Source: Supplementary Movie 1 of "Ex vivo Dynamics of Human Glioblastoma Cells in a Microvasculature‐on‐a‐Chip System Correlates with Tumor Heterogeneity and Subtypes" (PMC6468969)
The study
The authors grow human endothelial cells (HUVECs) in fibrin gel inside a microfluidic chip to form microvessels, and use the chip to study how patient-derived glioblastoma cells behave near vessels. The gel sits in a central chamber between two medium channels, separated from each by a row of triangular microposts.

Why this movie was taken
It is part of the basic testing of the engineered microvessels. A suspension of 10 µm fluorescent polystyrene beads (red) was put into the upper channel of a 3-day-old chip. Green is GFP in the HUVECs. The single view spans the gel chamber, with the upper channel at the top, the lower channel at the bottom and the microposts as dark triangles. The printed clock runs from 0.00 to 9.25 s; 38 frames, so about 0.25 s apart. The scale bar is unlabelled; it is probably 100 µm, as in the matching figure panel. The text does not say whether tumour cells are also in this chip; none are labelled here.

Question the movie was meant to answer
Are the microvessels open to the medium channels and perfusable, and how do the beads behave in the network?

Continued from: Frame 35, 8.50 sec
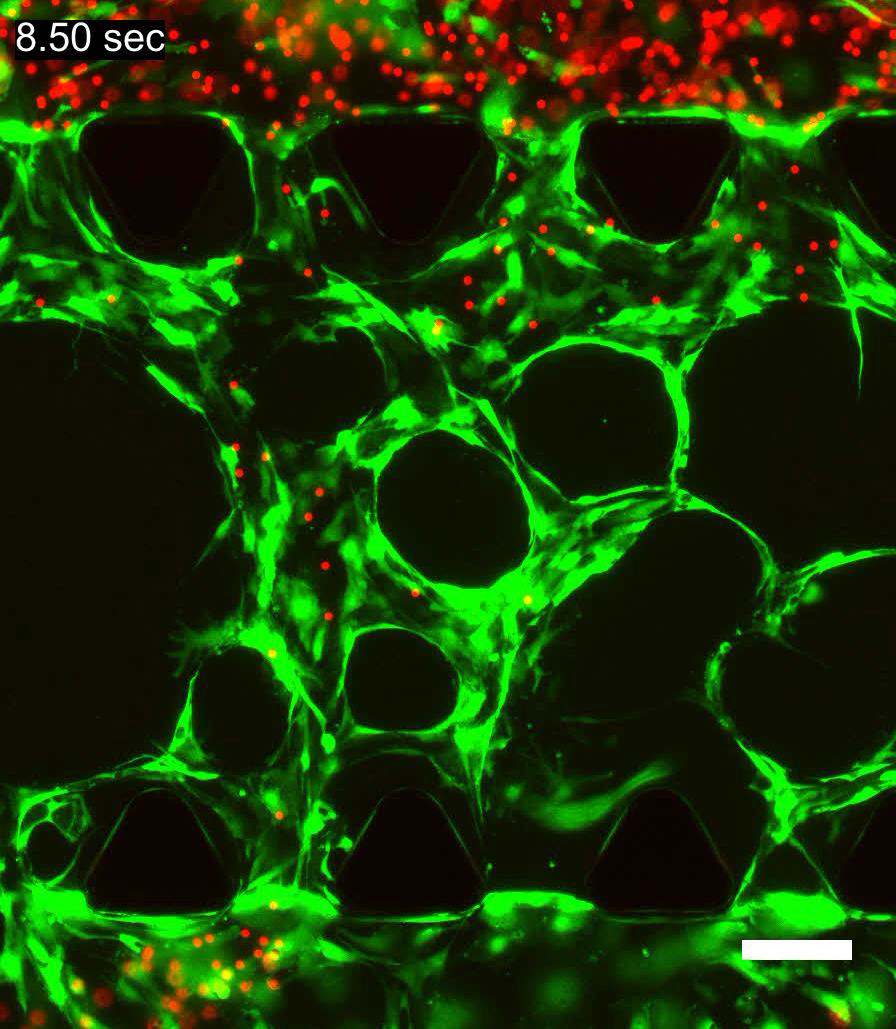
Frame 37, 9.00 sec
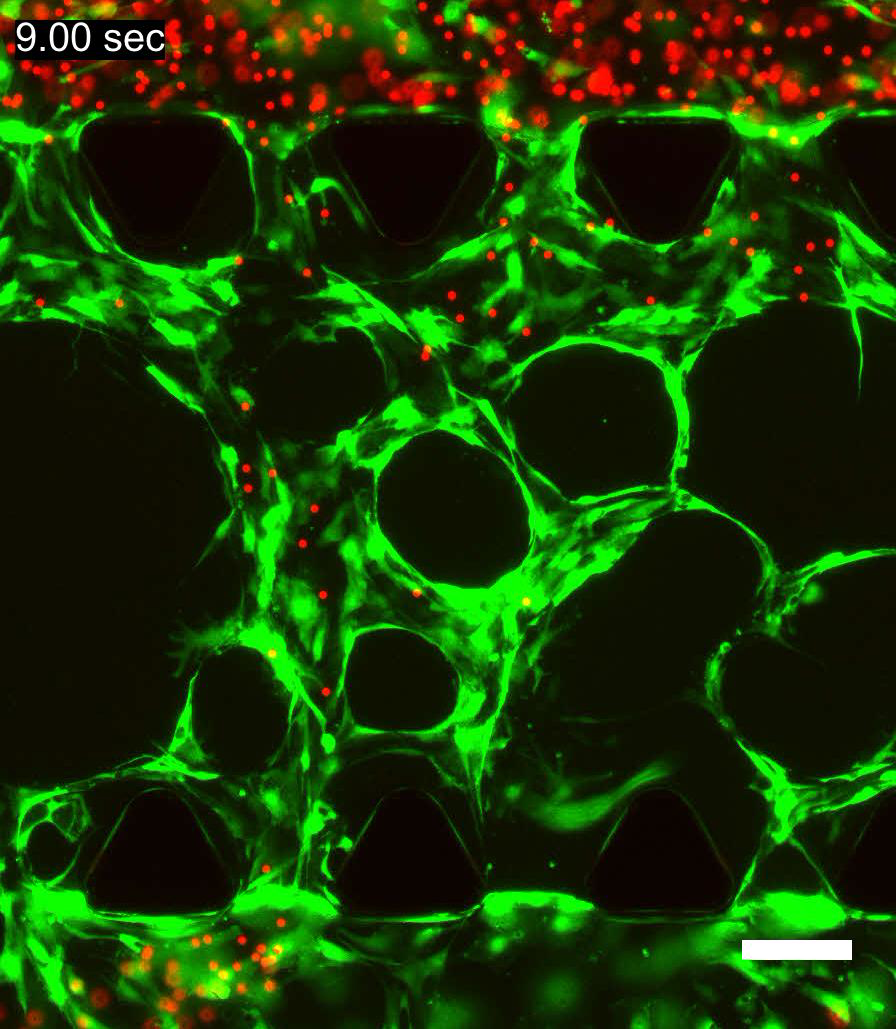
The network is still flowing, but at its lowest pace so far, and its endothelial neck speeds beads up in the same pattern: the bead entering between the two lower islands goes from about 27 to 42 µm per quarter second (if the bar is 100 µm). Another bead crosses the outlet to the lower mouth at about 25 µm per step, while one already in the lower channel slows from 10 to 7, as expected where flow spreads out.

In the wide collecting reach above the neck, steps stay short, at about 7–8 µm for one former pair member and 12–14 for the other bead and the one ahead, where the first beads made about 20–30. The outer feeder makes about 8–12, less than half its first rate, and the outlet also runs at about half its early speed. With every open route slowed together, a loss of driving pressure is more likely than a single obstruction.

The newer touching pair remains together at about 12 then 14 µm as it approaches the passage beside the central island, so its test is still pending; two followers make only 7–10. The central branch remains nearly stagnant, trapped beads stay put and the endothelium is unchanged.

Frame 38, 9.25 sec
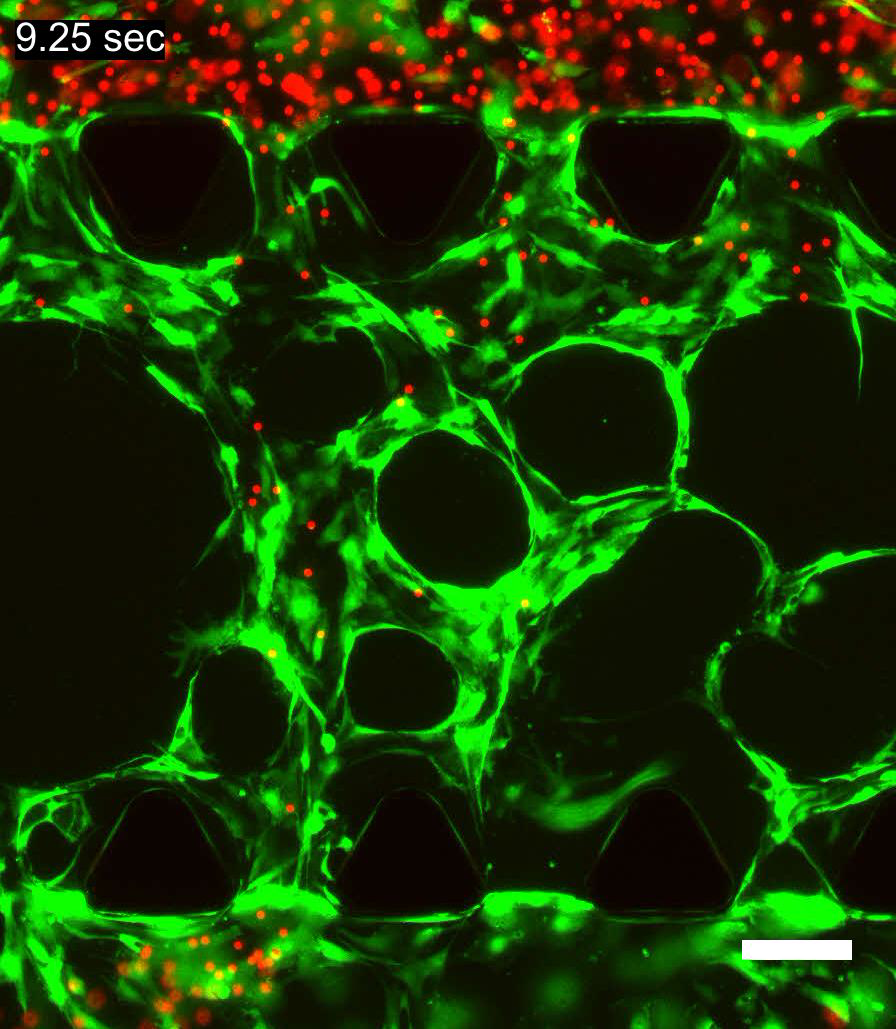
The microvessels end the movie open and perfused, but the apparent surge in this step is probably not faster flow. Nearly every moving bead, from the outer feeder (about 13–21 µm, if the bar is 100 µm) to the neck entry (about 36), the outlet (about 42) and slow beads in the right-hand inflow bed and lower channel, covers about twice its previous distance, while lodged beads and endothelium stay put. One bead apparently crosses the neck in a single step of about 110 µm. Such uniform doubling fits about half a second passing between these frames, whatever the printed clock says; a brief doubling of the driving pressure is possible but less likely. Halved, the steps match the slowed flow just before, so pressure has probably not recovered.

The touching pair from the third gap enters the passage beside the central island, takes about 34–40 µm over this longer step and parts to a clear gap, so it was not a bonded doublet. The constriction separates it as it did the earlier pair.

The central branch still creeps, the cord bead stays fixed, and the right-hand thin branches have carried no beads. The fibrin islands remain essentially bead-free, so the endothelial network confines 10 µm particles, although this does not test leakage of smaller molecules.

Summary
By day 3 the HUVECs have built connected, hollow microvessels around bead-free islands, probably fibrin. Medium flows from the upper to the lower channel, probably driven by a pressure difference, and carries 10 µm beads. Flow is present by 0.50 s and persists to 9.25 s, but it weakens: in the same places, beads move about a third to a half more slowly by the end, on every open route. The driving pressure has probably fallen, for example as medium levels equalise. The doubled steps of nearly all moving beads in the last frame probably reflect a longer interval, not recovery.

Beads enter through several upper gaps and follow two feeders. The outer feeder stays slow, while the passage beside the central island speeds beads up. Both join the left-central vessel, which narrows to a neck before its lower outlet. Successive beads repeat this acceleration and braking (3.00–4.25 s, and with lower peaks 7.00–7.75 s), with neck steps up to about 100–130 µm per quarter second (if the bar is 100 µm; the 10 µm beads look only about 7–8 µm wide on that scale, so distances may be underestimated). Beads in one lumen also differ in speed, probably with distance from the wall. Touching pairs separate in the constriction. The central branch creeps, thin right-hand branches carry no beads, and a few beads lodge. The endothelium shows no visible change over these nine seconds.

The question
The movie answers clearly for the left-central route and partly for the whole network. The vessels there open to both channels: beads enter the upper gaps at 0.00–0.50 s, and others leave through the neck and lower mouth repeatedly from the first second to the end. One bead followed from the third upper gap at 0.50 s reaches the lower mouth at about 6.25 s. Beads stay within the endothelial network, move at speeds set by route, calibre, position and the falling drive, and mostly pass without clogging. Perfusion of the thin right-hand branches is not shown: they may be closed, too narrow or poorly fed. Lumens are inferred from bead paths, and small-molecule leakage is untested.

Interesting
1. The slow central branch probably has an outlet beneath the right-hand of the two lower islands. Beads approach its junction from both sides, slowing: one from the right throughout, another from the left (about 2.5–9.25 s). At 0.00–0.50 s one bead slides from under that island into the lower gap at about 27 then 58 µm per quarter second. Confidence is moderate, since three beads show it and none is followed all the way. Confocal stacks and smaller beads or dextran could confirm the path.

2. Beads are lost from the stream on the way. Two are fixed throughout, and at least six more stop near posts or on endothelium during the movie, one on the cord above the lower-left island from about 5.25 s. The inflow bed also holds more beads at the end (about 33, against 19), which slower flow would favour too. Arrest is clear; adhesion versus lodging is uncertain. Because all routes slow together, these beads are unlikely to be the main cause of the slowing. Reversing the flow, or comparing coated and uncoated beads, would help.

3. Neighbouring endothelial cells probably experience very different shear, since bead speeds vary more than tenfold. In mouse and zebrafish vessels, low-flow segments regress beside high-flow ones as endothelial cells migrate away (PMC4401640), so the thin branches might be pruned. This is speculative, and the falling flow shows that shear here depends on how long the head is maintained; imaging for days under a constant head and without flow, with shear-responsive markers such as KLF2, would test it.

